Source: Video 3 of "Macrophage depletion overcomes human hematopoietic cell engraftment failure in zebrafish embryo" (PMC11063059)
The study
The authors label human hematopoietic cells with a lentivirus, inject them into zebrafish embryos before adaptive immunity is mature, and image their fate in the living host.

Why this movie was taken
It follows primary human CD34+ cord blood stem/progenitor cells after transplantation. The cells express nuclear GFP; about 50-100 are injected into the caudal vein of an embryo (wild-type according to the text) at about 36 h post fertilization. Only the human cells carry the GFP label. Single panel, greyscale fluorescence, whole anaesthetised embryo in agarose, lateral view, head to the left. Printed labels mark head, trunk, yolk sac and caudal hematopoietic tissue (double-headed arrow); small arrows added by the authors point to CD34-GFP cells. The clock is in hours: 0.0 h in the first frame, 11.5 h in the last usable one. The legend gives 12.5 h at 1 frame/3 min, but this file has only 24 frames, so the spacing is about 0.5 h if even. No scale bar is given.

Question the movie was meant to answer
Where are the human cells in the embryo, and how do their position and number behave over the hours after injection?

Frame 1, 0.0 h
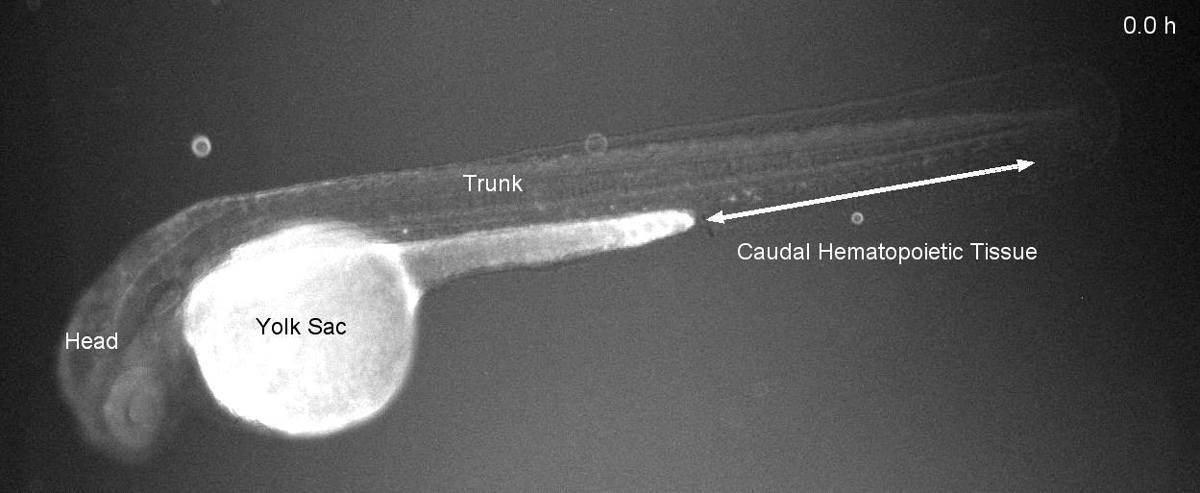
The host is a zebrafish embryo about a day and a half old, with a beating heart and a closed circulation but no adaptive immunity; at this age its defence rests on innate cells such as macrophages and early neutrophils. Blood normally leaves the heart through the dorsal aorta, turns in the tail, and returns through the caudal vein plexus. This slow, branching venous bed becomes the caudal hematopoietic tissue, where the embryo's own stem cells lodge and expand, much as in mammalian fetal liver. Human CD34+ cells injected into the caudal vein enter this loop, so the experiment asks whether they are held in that niche, carried elsewhere or lost.

At the start, a few small bright points, probably human nuclei with GFP, lie in the ventral tail just behind the yolk extension, at the front of the hematopoietic tissue, with isolated candidates in the trunk. The close-up shows the eye and ear vesicle but no convincing human nucleus in the head. Far fewer points are visible than the 50-100 cells injected; fast-circulating cells would blur out, and the yolk's intense autofluorescence would hide any cells over it. One frame cannot tell lodged cells from passing ones, or active homing from simple trapping near the injection site.

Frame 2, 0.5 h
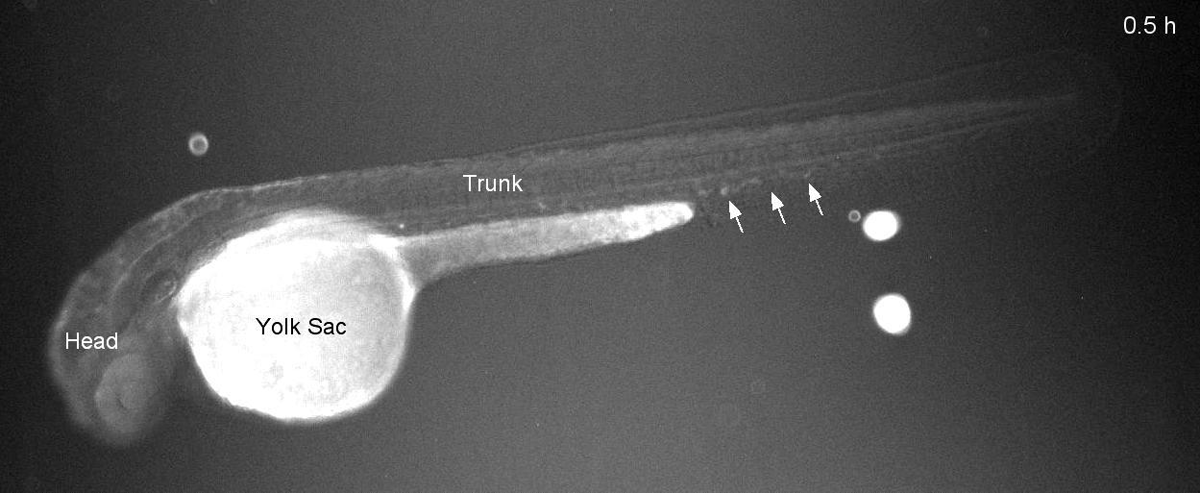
The human cells appear to be stopping in the front part of the caudal hematopoietic tissue rather than staying in the flow. The authors' arrows mark three positions along the ventral tail just behind the yolk extension. Allowing for the embryo's slight shift, faint spots already lay at or near these positions at 0.0 h, so the arrows need not mean new arrivals. Blood in such an embryo laps the body in well under a few minutes, so spots persisting for half an hour suggest lodged cells, although one could have replaced another between frames.

The slow, narrow venous plexus could hold them by size or by adhesion to endothelium; nearness to the injection site also favours trapping, so homing is not shown. No clear build-up appears in the head or trunk.

The two saturated bodies outside the tail are far too large to be single human nuclei and should not be counted as escaped or grafted cells.

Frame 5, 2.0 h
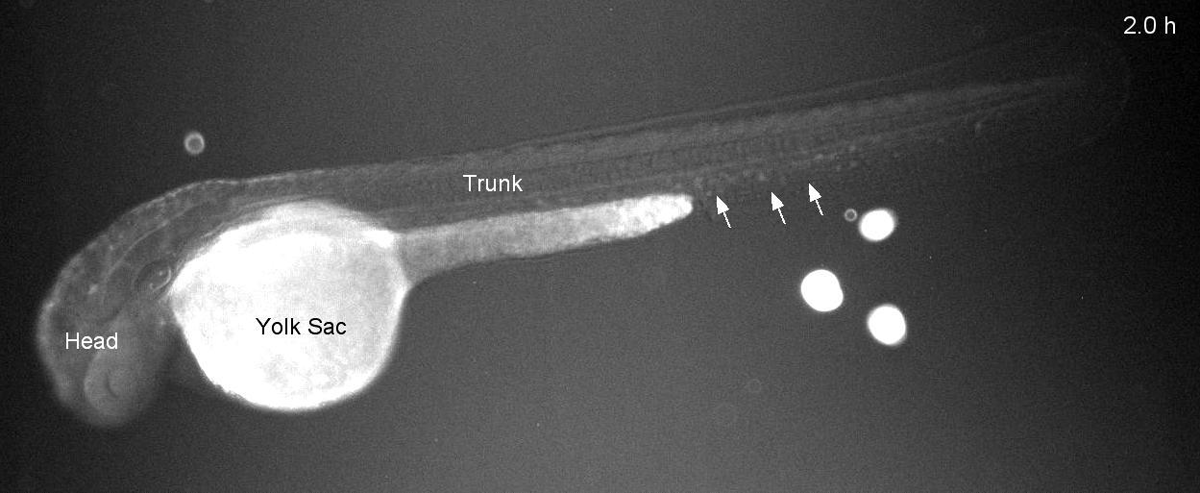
The human cells hold in the front half of the caudal hematopoietic tissue for another hour and a half, but they do not sit still. Measured against the body, the foremost point creeps headward, toward the yolk extension, and the authors' front arrow follows it. The rearmost arrowed point slips tailward past its arrow, by about 40 µm if the embryo is 3 mm long; the middle one shifts slightly the same way. The tail tissue here barely stretches meanwhile. Circulating blood would cover such distances almost at once, so slow crawling or repeated short slips fit better than free flow, although half-hour sampling cannot prove that each point is one cell. The headward creep runs with venous flow; the tailward one does not.

Faint points also appear farther back by 1.5-2.0 h. Human cells caught deeper in the plexus or host autofluorescence could explain them. In the trunk, a point above the front of the yolk extension fades after 1.0 h, and a drawn-out one above its middle is faint by 2.0 h. They may have re-entered the flow, left focus or been cleared.

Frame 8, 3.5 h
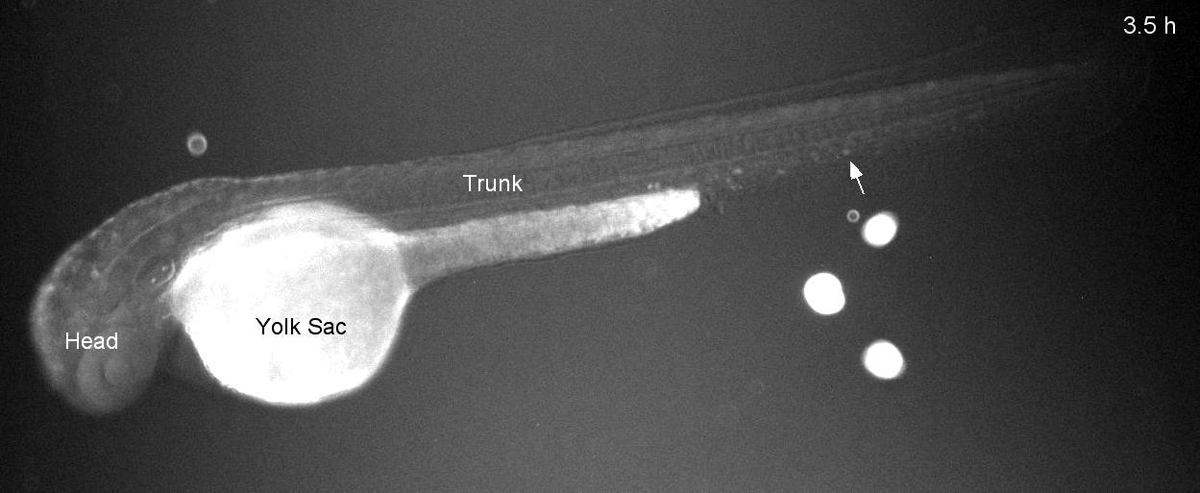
The human cells still lodge in the caudal hematopoietic tissue, and one continues to work its way deeper. The authors' single arrow now marks a nuclear-GFP point, bright at 2.5 h, that continues the rearmost track of the first two hours. Between 2.0 and 3.5 h it shifts tailward about 40 µm beyond the stretching of the tail, so growth or straightening does not account for the move. Venous blood runs headward, so passive rolling in the vein does not readily explain it either. The cell may be crawling, or a host macrophage may be carrying it; a replacement cell cannot be excluded.

Nearer the yolk extension, a faint point at 2.5 h becomes distinct at 3.0 h and stays in place to 3.5 h. By then a small cluster also lies just above the extension's tip, near the vein's exit toward the trunk. Release and recapture fits, but focus could produce the same brightening. Dimming therefore shows neither cell death nor macrophage clearance, and the new points do not establish division.

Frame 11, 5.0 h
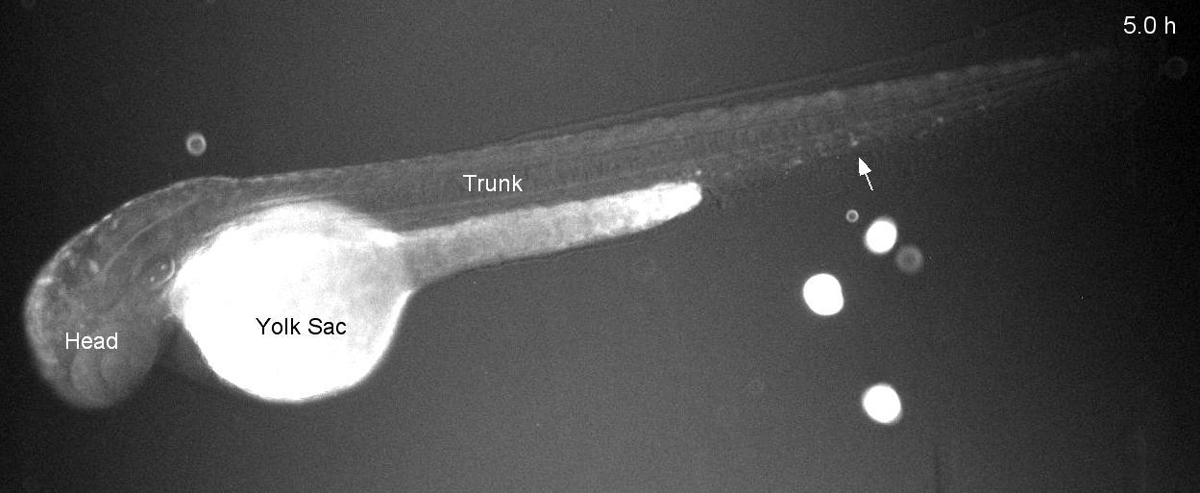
The human cells now part company: one leaves the front of the caudal hematopoietic tissue while deeper ones stay. The distinct point behind the yolk extension lies steadily closer to its tip at 4.0, 4.5 and 5.0 h, a headward shift of roughly 0.1 mm in 1.5 h. This is the direction of venous return, but far slower than blood, so a cell slipping or crawling along the vein toward the trunk is likely, although a chain of different cells would look alike. The cluster above the tip is gone by 4.0 h.

The arrowed point deeper in the tail has almost stopped; what little it moves matches the stretching tail, which fits firm lodging. Between the two, a fainter, often drawn-out point edges tailward by about 40 µm beyond that stretching. Opposite movements in neighbouring cells argue against one common drift.

A point farther back appears at 5.0 h, as host speckles begin to show along the back. Xanthophore autofluorescence becomes detectable after about 40 h of development [PMC10997200], the age reached here, so new rear points need not be human. Neither proliferation nor homing is shown.

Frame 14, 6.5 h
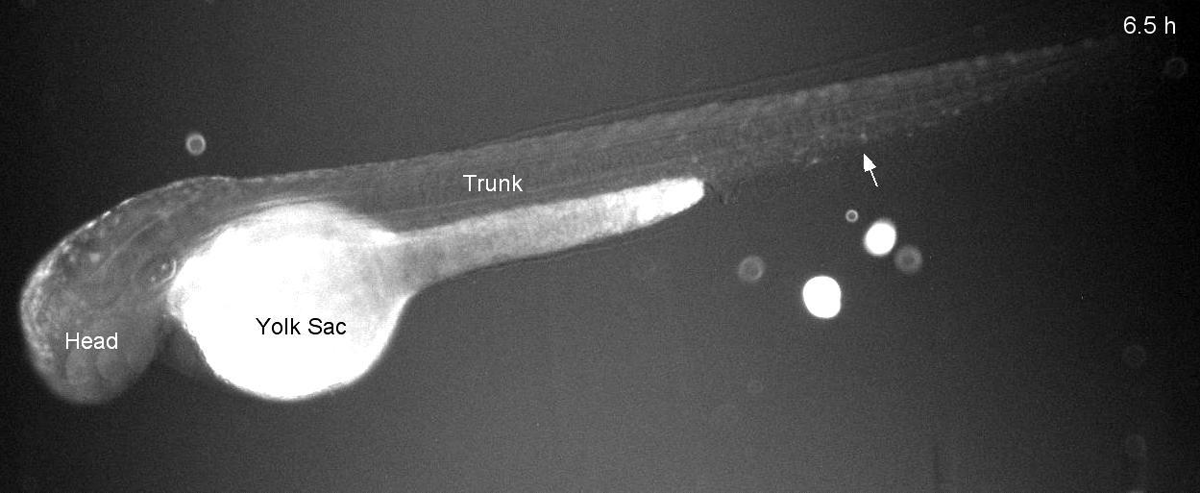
The human cells thin out at the front of the caudal hematopoietic tissue while those in its middle settle. The compact nuclear-GFP point at the yolk extension's tip is gone by 5.5 h, leaving only fainter, changing specks. Departure along the vein would follow from its earlier headward course, but loss of focus, clearance or hiding against yolk glare could also explain it.

The small group midway between the tip and the arrow becomes clearer by 6.0-6.5 h. Its leading point continues the tailward track seen since 3.5 h and then nearly stops. The arrowed site stays occupied, though its point is weaker by 6.5 h; its shift is small and mostly embryo growth. Two cells thus seem to have become lodged after slow tailward travel. Adhesion, wedging or uptake by a resident macrophage could each stop them.

Host stem cells may still be scarce here: one study places their main lodgement after 48 h of development [PMC9524573]. Residence alone does not show niche signalling. The head speckles, and similar ones along the back, follow the surface and are probably host autofluorescence.

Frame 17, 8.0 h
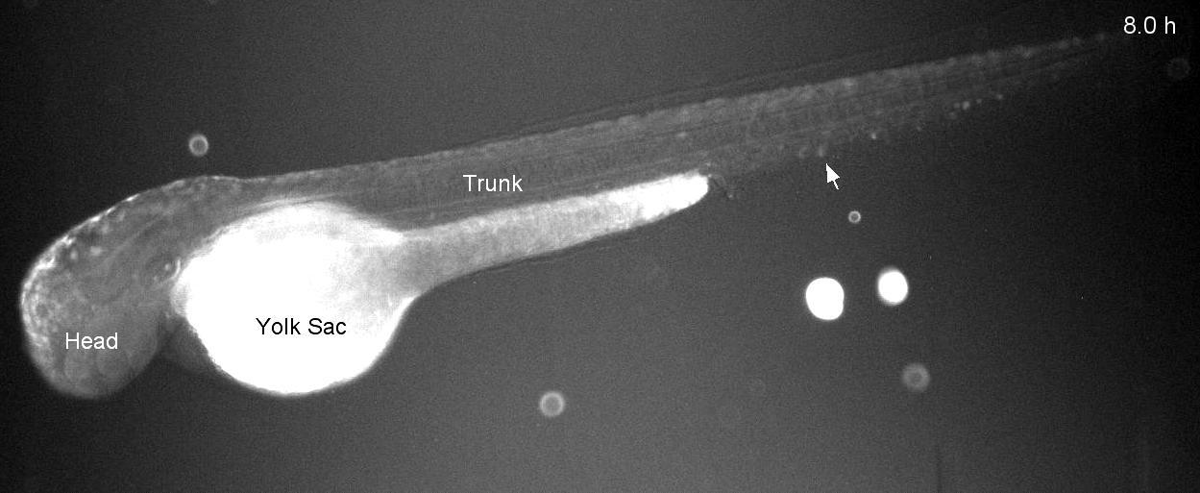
The human cells in the middle of the caudal hematopoietic tissue stay lodged eight hours in. The authors' arrow jumps back toward the yolk extension at 8.0 h, but this is not one cell migrating: the point it marked through 7.5 h remains at its old site and at least as bright as at 6.5 h, and the arrow now marks the small group already present then. Both positions move little beyond the stretching of the tail, which favours stable lodging by adhesion or a tight fit in the vessels. The newly arrowed point looks drawn out across the tail axis at 7.0-8.0 h, so the cell may be deforming in its channel, although two close objects could look the same.

Points farther tailward sharpen by 7.5-8.0 h, and the brightest keeps pace exactly with the tail tissue. Human cells recaptured in the distal plexus would fit, but so would fixed host pigment cells gaining autofluorescence, as speckles along the back are doing. Neither division nor net recruitment is shown. The trunk gains only an isolated point along its midline, above the rear yolk extension, away from the main veins and perhaps also host.

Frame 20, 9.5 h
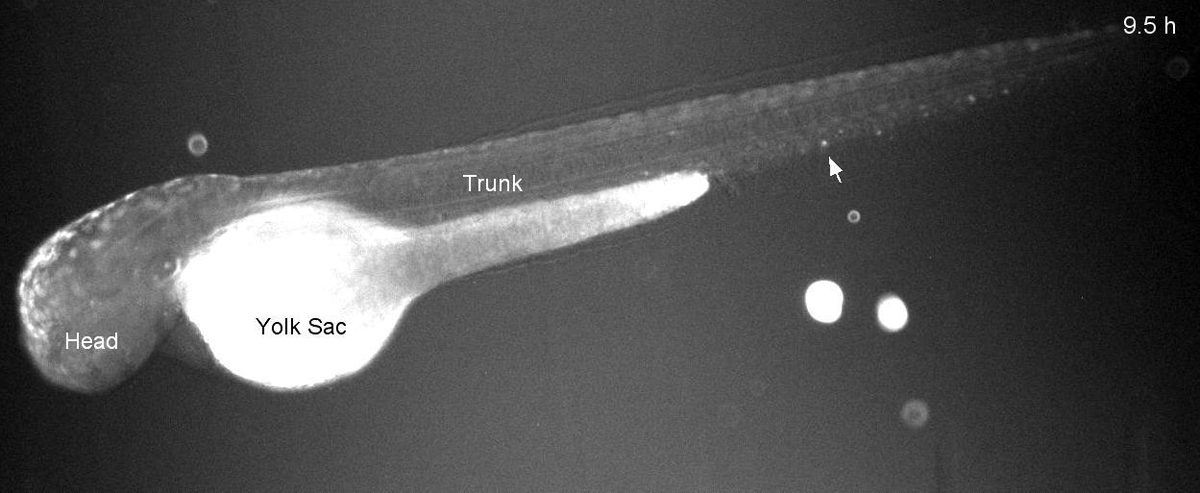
The arrowed human cell keeps its place in the middle of the caudal hematopoietic tissue but changes shape. Drawn out at 8.0 h, its nuclear-GFP point becomes round and compact by 9.0-9.5 h, and its peak contrast more than doubles. Its neighbours dim or brighten far less, so a focus change of the whole tail is unlikely. The cell may have rounded up, or its nucleus may have turned or come into focus within the vessel. Rounding can precede division, but nothing here shows two daughters. It lies a few micrometres more dorsal and hardly moves along the tail, so lodging still fits, by adhesion or wedging.

The previously arrowed cell, farther back, also stays put. Near the rear, small companions fade, but the brightest point persists and is slightly stronger than at 8.0 h, fixed in the growing tail. The rear signal is therefore retained rather than dispersing, though a host pigment cell could be as immobile as a lodged human cell. Faint specks near the yolk extension's tip change from frame to frame and may be cells in transit. The trunk gains no group.

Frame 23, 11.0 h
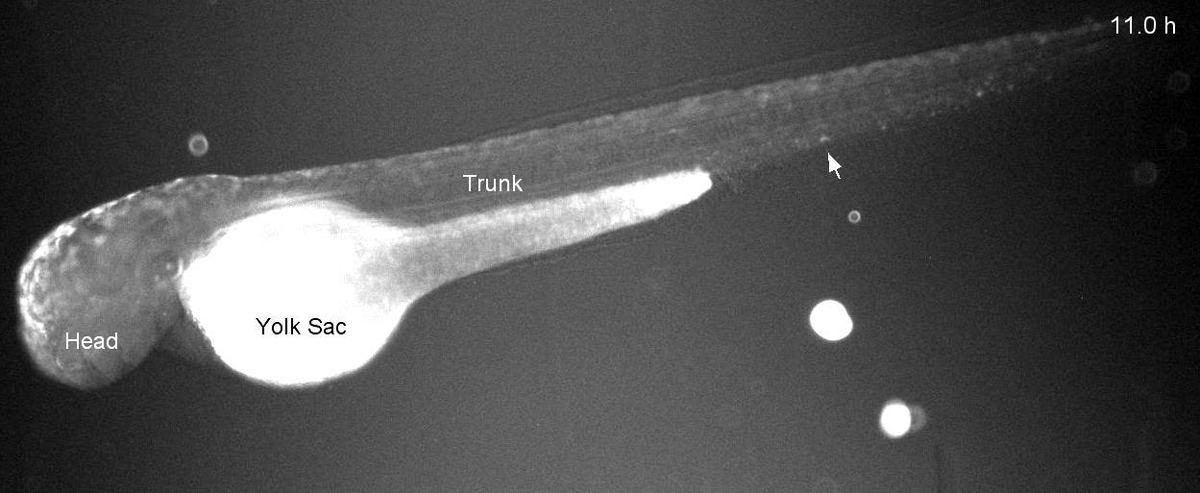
The human cells are still held in the middle of the caudal hematopoietic tissue at 11 h, but the arrowed one begins to stir. Its nuclear-GFP point is compact and brightest at 10.0 h, is drawn out along the vessel axis at 10.5 h, and is dimmer and still stretched at 11.0 h, when it has shifted headward by more than 10 µm against the surrounding tissue. Neighbouring points stay compact, so blur of the whole field does not explain the shape. A cell squeezing or spreading along endothelium and starting to crawl downstream would fit. A macrophage handling it, or two unresolved daughters, are alternatives that this resolution cannot exclude.

The previously arrowed cell farther back keeps its place but dims by about a third, which release of material, dying, bleaching or focus could cause. The brightest rear point is steady, which argues against bleaching across the field, unless it is a host pigment cell gaining autofluorescence. Speckles along the back continue to increase. Neither head nor trunk gains a convincing human group, so retention is seen without evidence of expansion.

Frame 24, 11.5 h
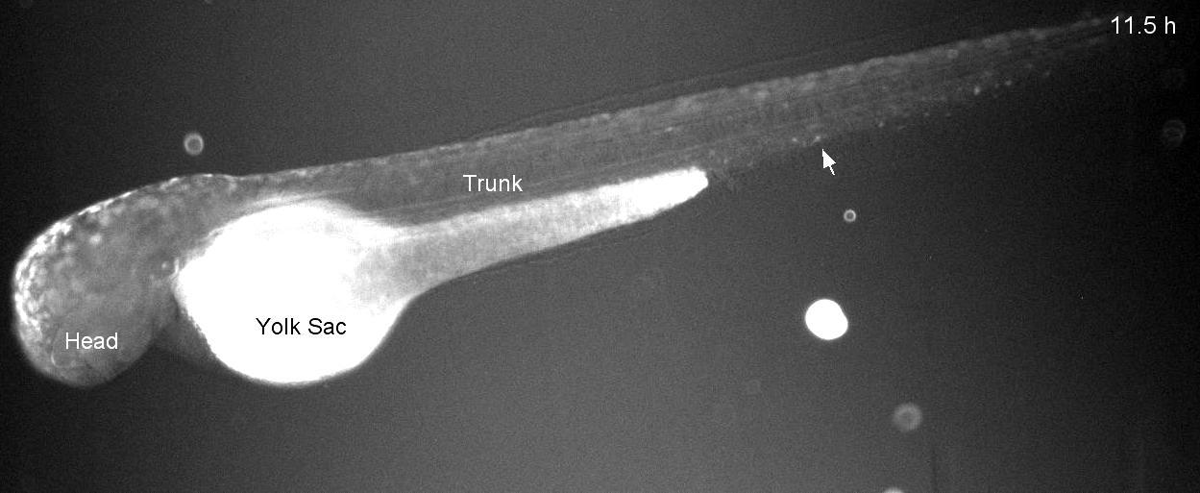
The human cells end the record still in the middle of the caudal hematopoietic tissue. Most of the arrowed point's headward move in this last half hour is that of the whole embryo, but a little remains after allowing for it, continuing the shift begun after 10.5 h: about 20 µm in an hour. The cell is therefore probably creeping headward again rather than fixed for good. A second point just headward of it is brighter than at 11.0 h, but one like it was already there at 10.0 h, so it does not show a division. The previously arrowed cell and the two clearest rear points keep their places in the tail; the rear ones may be host pigment cells.

Over 11.5 h, the front of the niche loses its early bright points, at least one apparently by slow headward travel, while two mid-niche points can be followed for hours through slow movement and then lodging. No convincing group colonises head or trunk. Adhesion, narrow channels and uptake by macrophages could all hold the cells. Few candidates and host autofluorescence prevent a reliable count, and residence alone does not show that cells stay alive, stem-like or engrafted.

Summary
Human CD34+ cells injected into the caudal vein enter a loop in which blood leaves by the dorsal aorta and returns through the slow, branching venous plexus of the caudal hematopoietic tissue, the embryo's own stem-cell niche. Few nuclear-GFP points are visible at 0.0 h, mostly in the front of this tissue. They persist far longer than a circuit of the blood, yet several move slowly. One track shifts tailward by roughly 0.1 mm in the first 3.5-4 h, beyond tail growth, then stays fixed to the tissue until 11.5 h. A second, clearest from 3.5 h, does likewise and settles by about 6 h. Near the yolk extension, a point travels headward by a similar distance from 3.5 to 5.0 h and is gone by 5.5 h; later the front holds only faint, changing points. The second mid-niche point rounds up by 9.5-10.0 h, elongates at 10.5 h and creeps headward by the end. Rear points strengthen from about 6.5 h and persist without moving in the tissue. No division or engulfment is resolved.

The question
The movie answers partly. Candidate human cells are mainly in the caudal hematopoietic tissue: at first in its front half, later mostly in its middle, with further candidates at the rear. Neither head nor trunk gains a convincing human group, though yolk glare could hide cells. The arrows switch between tracks, but each of the two mid-niche tracks can be followed for hours, with identity inferred from half-hour steps. Number remains uncertain: bright points decline at the front, the middle keeps about two or three, and the rear gain may be host. The authors' legend calls this circulation and disappearance; the front fits disappearance, but the two mid-niche tracks persist. Retention of a few cells is supported; active homing, expansion, lasting engraftment and preserved stem-cell identity are not shown.

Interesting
1. Neighbouring cells move in opposite directions, tailward in the middle and headward near the outflow, at about 25-80 µm per hour. Cells could crawl against or slip with the flow, or macrophages could carry some; a companion recording shows macrophages against CD34-GFP cells 2 h after transplantation. Confidence is moderate for the movement and low for the cause. Imaging every minute with endothelial and macrophage reporters, with integrins blocked or macrophages depleted, would test this.

2. The rear points appear and strengthen as speckles spread along the back from about 4 h, just past 40 h of development, when xanthophore autofluorescence becomes detectable [PMC10997200]. They may be host pigment cells, so part of the apparent rearward spread may not be human. Confidence is moderate for the back and low to moderate for the rear ventral points. Uninjected siblings, spectral imaging and staining for human nuclei would separate them.

3. The mid-niche point goes from drawn out to round and bright, then elongates and shifts headward. Squeezing and crawling, rounding for division, or handling by a macrophage could each do this. Confidence is moderate for the shape change and low for the cause. High-resolution imaging with endothelial, macrophage and human membrane labels would decide.

